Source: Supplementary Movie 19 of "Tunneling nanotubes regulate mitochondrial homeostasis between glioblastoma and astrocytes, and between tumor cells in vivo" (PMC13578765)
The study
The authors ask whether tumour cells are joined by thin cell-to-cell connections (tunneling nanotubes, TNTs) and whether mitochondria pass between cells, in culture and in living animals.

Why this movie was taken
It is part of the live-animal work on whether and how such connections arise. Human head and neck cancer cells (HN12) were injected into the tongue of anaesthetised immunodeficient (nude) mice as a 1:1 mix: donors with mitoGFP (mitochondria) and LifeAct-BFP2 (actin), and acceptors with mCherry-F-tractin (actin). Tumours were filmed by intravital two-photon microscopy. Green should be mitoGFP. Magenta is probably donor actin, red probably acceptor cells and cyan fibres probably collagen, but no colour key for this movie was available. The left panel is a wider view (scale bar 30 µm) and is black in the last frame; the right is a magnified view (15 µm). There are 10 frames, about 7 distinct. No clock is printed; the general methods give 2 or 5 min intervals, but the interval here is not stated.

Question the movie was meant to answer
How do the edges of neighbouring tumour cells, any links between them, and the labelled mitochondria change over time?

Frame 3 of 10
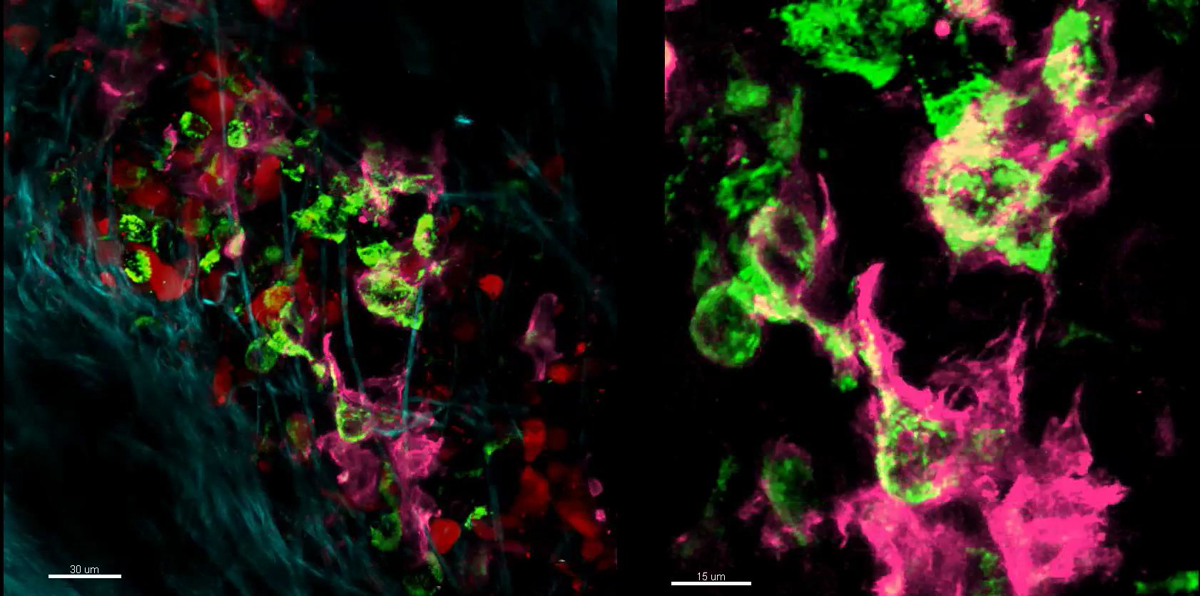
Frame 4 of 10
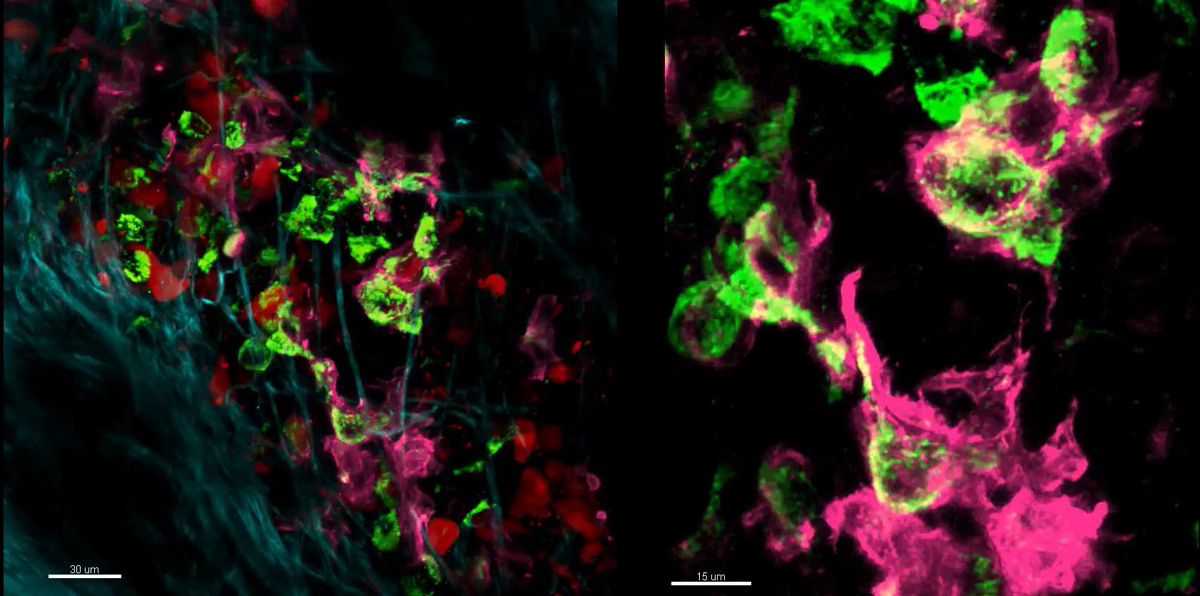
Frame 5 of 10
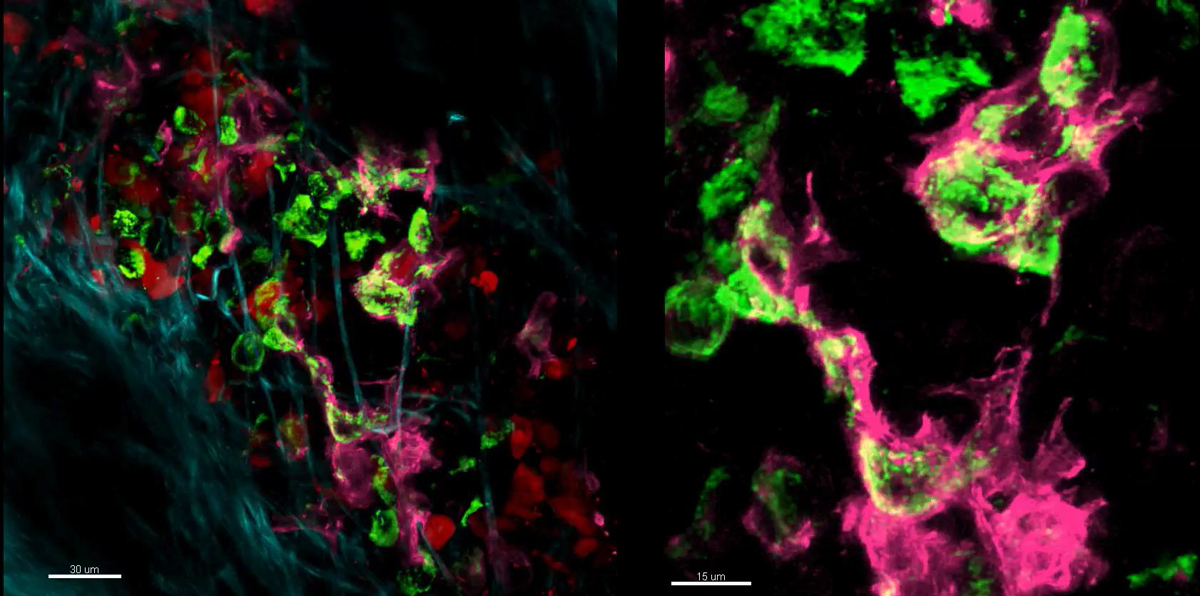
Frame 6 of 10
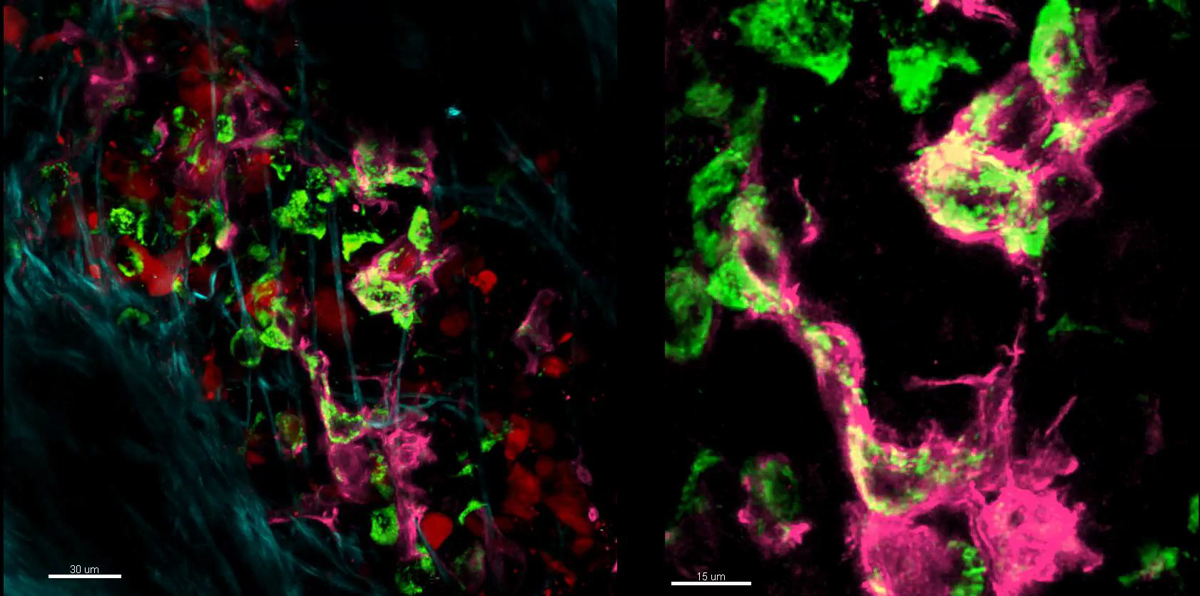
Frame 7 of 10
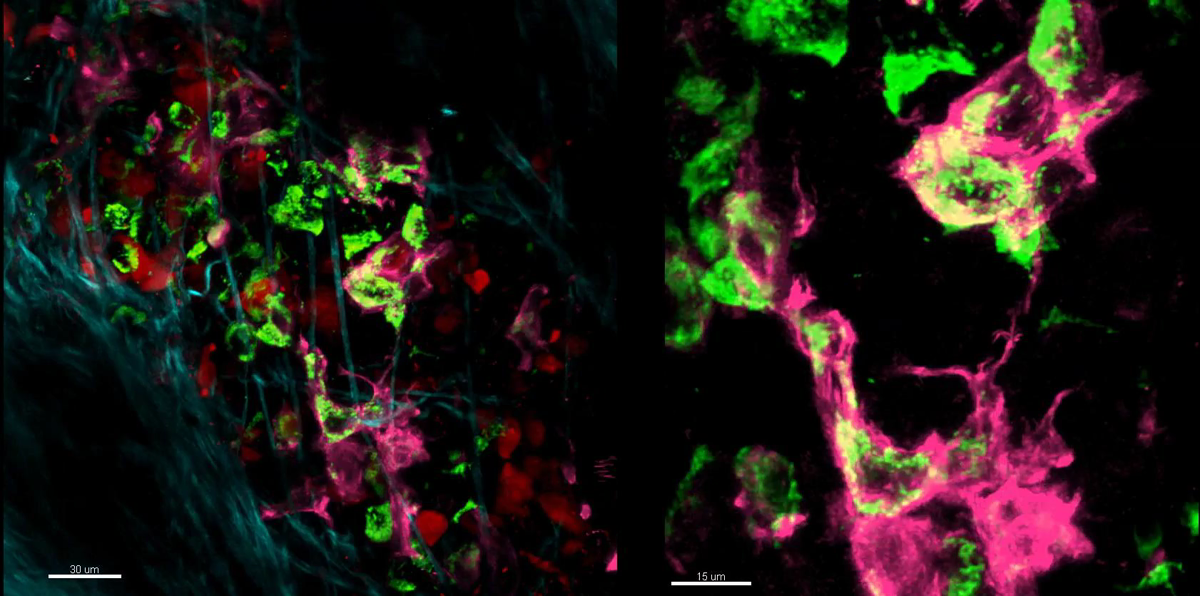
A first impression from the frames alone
A thread forms by perforation and collapse of a thin actin sheet, not only by filopodial outgrowth. Seen: the corner is a broad sheet with small holes (frame 3). The holes become one large opening framed by strands (frame 4), one strand ends freely (frame 5), and the rest narrows to a column with a side strand and a fine leading thread (frame 6). By frame 8 it is a Y-shaped fork carrying the thread. Inference: holes opening in a sheet could leave a tubular base from which a finer actin protrusion then extends. That is a hybrid of the two usual TNT routes (protrusion growth, or cells drawing apart). Folding or tilting of the sheet in a projection could look similar.

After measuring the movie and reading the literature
Shrinking actin sheet leaves strands beside a thread
In one event in a live mouse tumour, a thin-looking sheet at a cancer cell's corner opens a hole and shrinks to strands, but the thread reaching the next cell looks more like a spike already at the sheet's edge meeting a second spike from the other cell.

This rests on one event in one movie. The tests that would settle it (single optical sections, a membrane label, shorter intervals, inhibitors) cannot be run on these files, and Figure 7A, which shows the experiment, could not be seen.

The paper uses the movie as its example of a tunneling-nanotube-like thread made by filopodia from two cells. The first reader saw that one side starts as a broad actin sheet which perforates and collapses.

The change is there in the projected images. No hole is seen at this spot in frame 1; frame 3 has two, about 9.5 and 3.8 um2, and frame 4 one of about 53 um2. By frame 5 a border is gone, leaving a notch and a free side strand. Measured area falls from 9133 to 3916 px and width from about 19 to 8 um by frame 5 and 6 um by frame 7, then rises in frame 8. These figures are overstated: the window was fixed while the tissue drifted, about 10 px each way by frame 5 and 32 px sideways by frame 8. Small enclosed gaps also occur elsewhere in frame 1 and equally dark patches in the lower cell mass, so darkness does not prove a hole through a sheet. The panel dims somewhat to frame 5, but the lower mass loses only about 5%.

The step from collapse to thread is weaker. A spike stands at the sheet's right edge before the hole, and the upper donor has its own protrusion from frame 3. The dark gap between them is 2-4 um in frames 4-6, nearly closes in frame 7 and is faint in frame 8. So the hole gives the side strand and a narrow base, while the link fits two protrusions meeting, as the authors say. Against this, the lower tip falls back and extends again, so the early spike may not be the later thread.

A collagen fibre runs nearby, but the thread strays up to 4.2 um from it and no chance test was made. Fibroblasts on suspended fibres build sheets between strands in the opposite order (PMC7374753). I found no paper describing a nanotube from a perforated sheet, in a limited search.

Of five other movies, none clearly repeats it; only movie 20 shows formation, and a moving cell confounds it.

Verdict: the sheet change is confirmed as seen in projection; that it makes the thread is untested and only partly supported.

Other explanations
1) Projection: fold, tilt, overlapping ruffles or a move out of the imaged depth, about 20%. For: only projections; sheet dims from 131 to 67; dark gaps also occur in the control mass. Against: progressive change over four time points, hole enclosed at three thresholds.
2) The reader's hybrid, perforation and collapse make the base and then a filopodium grows, about 15%. For: column and fork come from the sheet, and the tip extends anew after frame 5. Against: a spike predates the hole; the upper part belongs to the other cell.
3) Pure filopodial growth, sheet irrelevant (the paper's reading), about 10%. It explains the thread and overlaps with the best reading; only the role of the sheet differs.
4) Cell dislodgement, low: path between hand-placed anchors stays 18-22 um, a weak test.
5) Bleaching or display change alone, low: the lower mass keeps median 165-182, though the panel as a whole dims to frame 5.

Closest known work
Nearest: PMC7374753 (opened): fibroblasts on suspended fibres extend twines to a neighbouring fibre and a lamellum fills the gap to make a sheet. Same elements, opposite order, in vitro, no cell-cell thread.
PMC13578765 (opened): source, same thread by filopodia from two cells.
PMC9030013 (opened): TNTs on fibre networks by contact, docking and stretching as cells part; no perforated sheet.
PMC13237313 (opened): review, two formation modes; no sheet route in passages read. PMC13105407 (opened): nothing on sheets in passages read.
PMC5490010, PMC8185649 (openings only): tunnels and holes through thin endothelial cells; no thread.
Left as new: one in vivo example of a holed, shrinking sheet beside a forming TNT-like thread.

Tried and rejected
Left and right panels as simultaneous (offset by one frame). Left-panel drift for frames 7-8 (black frame). Small gaps in frames 2-3 as a link (paths jump). Guidance by collagen (offsets up to 4.2 um, no chance test). Movie 20 as a repeat (moving rounded cell). My earlier statement that drift is too small to matter: it adds up and the window was fixed. Hole darkness as proof of a through-hole: control mass is as dark in places.

